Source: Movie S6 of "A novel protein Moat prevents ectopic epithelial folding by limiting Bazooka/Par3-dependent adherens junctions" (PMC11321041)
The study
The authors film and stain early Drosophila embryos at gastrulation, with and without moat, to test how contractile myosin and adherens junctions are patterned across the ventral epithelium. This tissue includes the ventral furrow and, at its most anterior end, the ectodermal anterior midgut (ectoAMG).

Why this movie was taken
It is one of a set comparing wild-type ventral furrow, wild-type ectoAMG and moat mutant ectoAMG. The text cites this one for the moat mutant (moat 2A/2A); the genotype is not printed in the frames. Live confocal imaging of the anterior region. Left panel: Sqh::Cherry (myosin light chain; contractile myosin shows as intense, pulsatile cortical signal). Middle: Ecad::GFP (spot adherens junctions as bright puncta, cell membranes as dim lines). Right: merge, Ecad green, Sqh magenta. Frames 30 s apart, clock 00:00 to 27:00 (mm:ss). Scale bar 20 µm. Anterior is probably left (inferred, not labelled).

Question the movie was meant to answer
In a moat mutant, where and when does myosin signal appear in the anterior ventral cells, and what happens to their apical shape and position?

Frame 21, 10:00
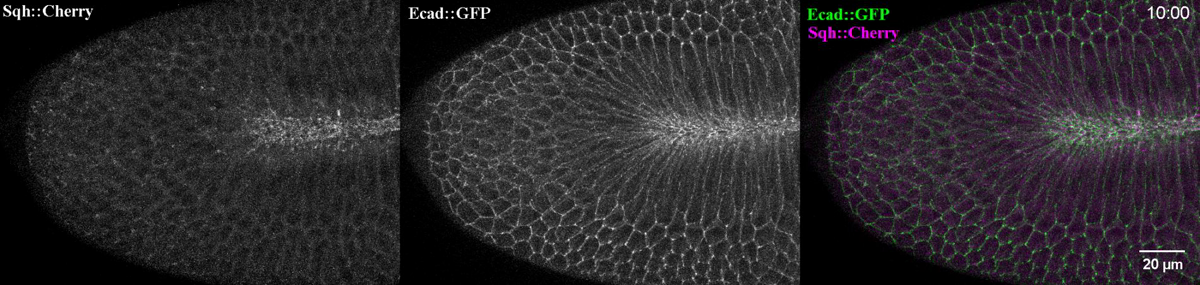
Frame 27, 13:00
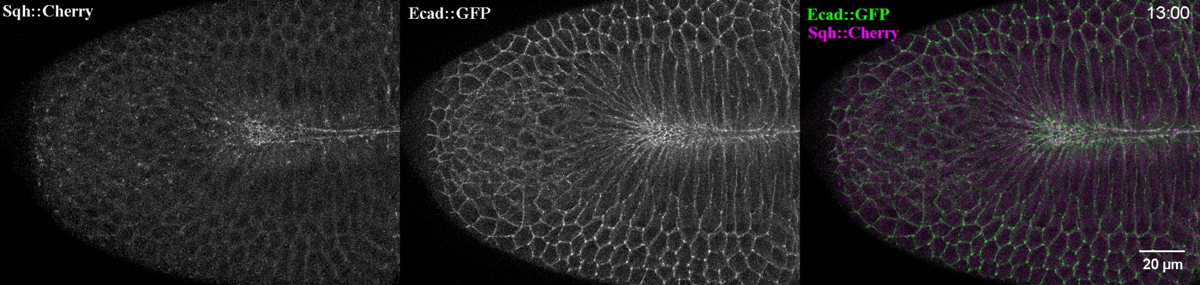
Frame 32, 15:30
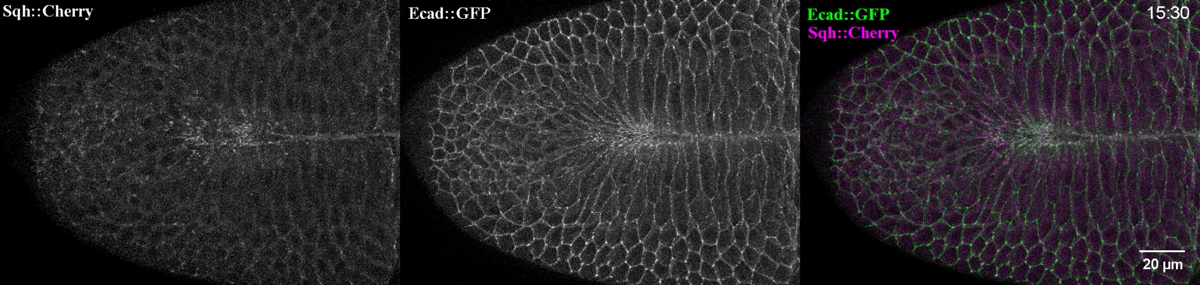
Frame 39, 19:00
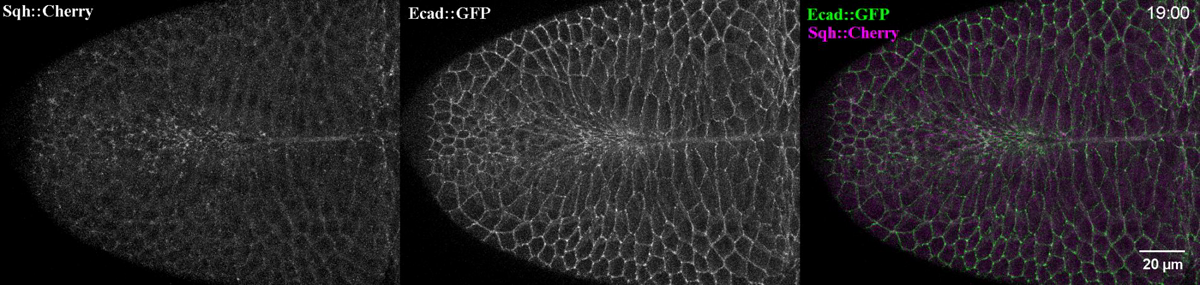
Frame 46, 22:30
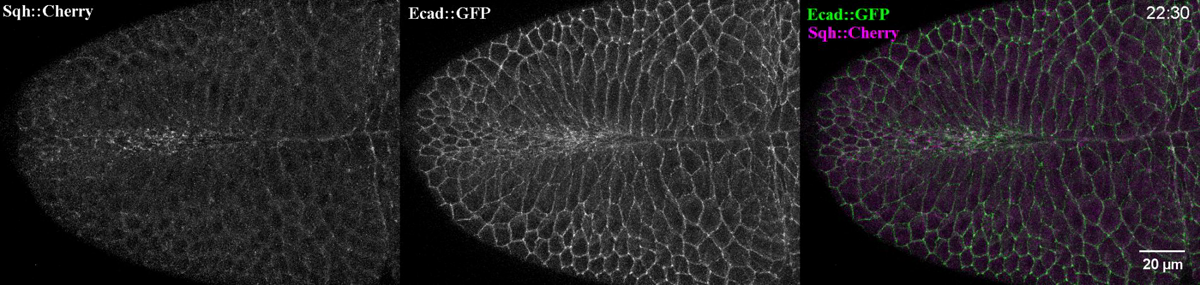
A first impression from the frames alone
Myosin front starts moving anteriorly at about the time the posterior band folds. Seen: until about 10:30-12:00 the dense Sqh band keeps a nearly fixed, splayed anterior end. Once the posterior part folds into paired lips, coarse Sqh clusters appear among the fanning cells (about 13:00-14:00). They extend forward, by roughly 60 µm over about 10 min, to form a midline streak by about 22:00. Known: in the posterior midgut a Rho/myosin wave spreads by mechanical relay between cells. Inference: without moat, ectoAMG cells may be competent to respond to pull from the furrow, so folding could trigger a relay. A timed cell-intrinsic programme, unmasked early, would look similar. The order of folding then spread is not explained by moat loss alone.

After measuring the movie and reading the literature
Forward myosin spread: part carried, part newly formed
In one filmed moat mutant fly embryo, contractile myosin advances toward the head as the furrow folds; about a third to a half of that advance is tissue sliding forward and the rest is new myosin in cells ahead, and whether folding triggers it is untested.

Cause cannot be decided here: nobody isolated the ectoAMG or blocked folding during live imaging, and there is one moat myosin movie. Movie S3 is the same embryo.

What is seen. The anterior end of the furrow's myosin band holds near one position until about 9.5 min and then advances. The posterior band narrows into lips at 11-12 min. Tissue flow toward the head begins somewhat earlier and peaks at 12 min, so 'folding first, spread second' is too sharp; the two coincide within 1-2 min.

From frame 28 to 48 the spot front advances 44 um. Tissue tracked in the cadherin channel at that front moves 16-18 um in the same time; counted from frame 21 it is about 22 of 43 um. About a third to a half is therefore carriage. The flow method recovered synthetic shifts of 1, 2.5 and 4 px. The remainder comes as two jumps, at frames 28-29 and 44-45, the first also visible by eye. Spot signal corrected for shrinkage peaks two- to several-fold above lateral control in pooled bins, so crowding and carriage alone do not explain it.

The order of onset is the test that the relay needs. Near the furrow the pooled rise is ordered outward (12.5 to 14.5 min), as a relay predicts. Farther out it is not ordered in either half of the tissue, but the halves disagree on which region lags, and one pole bin does not rise at all. Uncorrected occupancy looks more like a front. I therefore neither confirm nor exclude a relay.

Wild type shows forward travel of the furrow tip in 2 of 2 movies, and S4 may show new activation ahead of the band too. The later anterior streak is missing in the one wild-type ectoAMG movie. Only that streak is distinctive of the mutant, and the source paper already shows it (Fig 3B).

The paper shows that ectoAMG folding needs Cta/T48 and Baz, and that moat embryos with baz RNAi mostly close the furrow (N=42) yet keep the normal end (N=20). Closure is thus not sufficient, although Baz loss could also abolish a response to pull. Mechanical induction by mesoderm folding is established for posterior endoderm (PMC5264015).

My estimate for the new myosin: intrinsic low myosin made effective by persistent junctions 45%, contiguous relay 20%, long-range pull 20%, remainder crowding, carriage or imaging effects.

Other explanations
(1) Contiguous relay from the furrow (~20%). For: timing; ordered rise over the three bins nearest the furrow; late front outruns tissue. Against: farther bins are not in order in either half of the tissue. Upper half, band to pole: 12.0, 11.0, 14.0, 18.5, 15.0, 15.5 min; lower half: 13.0, 14.0, 17.0, 13.0, 14.0, 15.0. Which bin lags differs between halves, so the far order is noisy and this test is weak.
(2) Long-range pull acting on many cells (~20%). For: scattered onset within a few minutes of folding. Against: no direct evidence. baz RNAi with a closed furrow shows that closure is insufficient, but Baz loss may remove the response.
(3) Pure carriage (~3%): against, jumps and late outrunning.
(4) Pure apical crowding (~7%): tissue area falls to 0.11-0.25 of frame 20 by frame 46 and explains much of the late brightness; area-corrected signal still rises, but thresholded spots may gain from crowding.
(5) Focus, projection or display change (~5%): lateral control stays low, but it does not lie on the folding, curved pole.

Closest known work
Nearest opened, same tissue: PMC11321041 (source) reports early ectoAMG folding with mildly raised myosin. Left as new: the split of the advance into carried and new parts, in one embryo.
Nearest opened, same idea: PMC5264015, Mitrossilis 2017 (passages): mesoderm invagination stretches posterior endoderm and triggers Fog-dependent apical myosin, tested by applied force; constriction after an indent in sna mutants spreads at 0.29 um/s (~17 um/min). Differs: other tissue and genotype, real perturbations, faster than the ~4.4 um/min front here.
PMC7717907 (listing only, not opened): optogenetic Rho1 activation. Bailles 2019 posterior midgut wave: recalled, not found in checks, not tested.

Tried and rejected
My first version said the advance was mostly carriage: withdrawn, since carriage is 36-52%. It also said distal cells always rise ~3 min before intermediate ones: withdrawn. Pooled data gave half-rise medians 12.5, 13.5, 15.0, 18.0, 16.5, 15.0 min (18 re-analyses of one embryo), but the two tissue halves disagree on which bin lags. The comparison used the earlier of two distal bins, and distal was before or equal to bin 150-180 in only 11 of 18. The lower-half pole bin (60-90) does not rise above its early level (peak 0.0047, early maximum 0.0062). Occupancy without area correction rises later and nearly in order (10.0, 13.0, 14.5, 22.5, 23.0, 20.5, 21.5 min), closer to a front. In wild-type S4 the front also moved faster than the tissue early (242 to 139 px, frames 6-11), so new activation ahead of the band is not moat-specific either; that automatic front is noisy. Midline argmax kymograph failed late. The -11 to -12 um/min segments are threshold jumps. One script crashed.

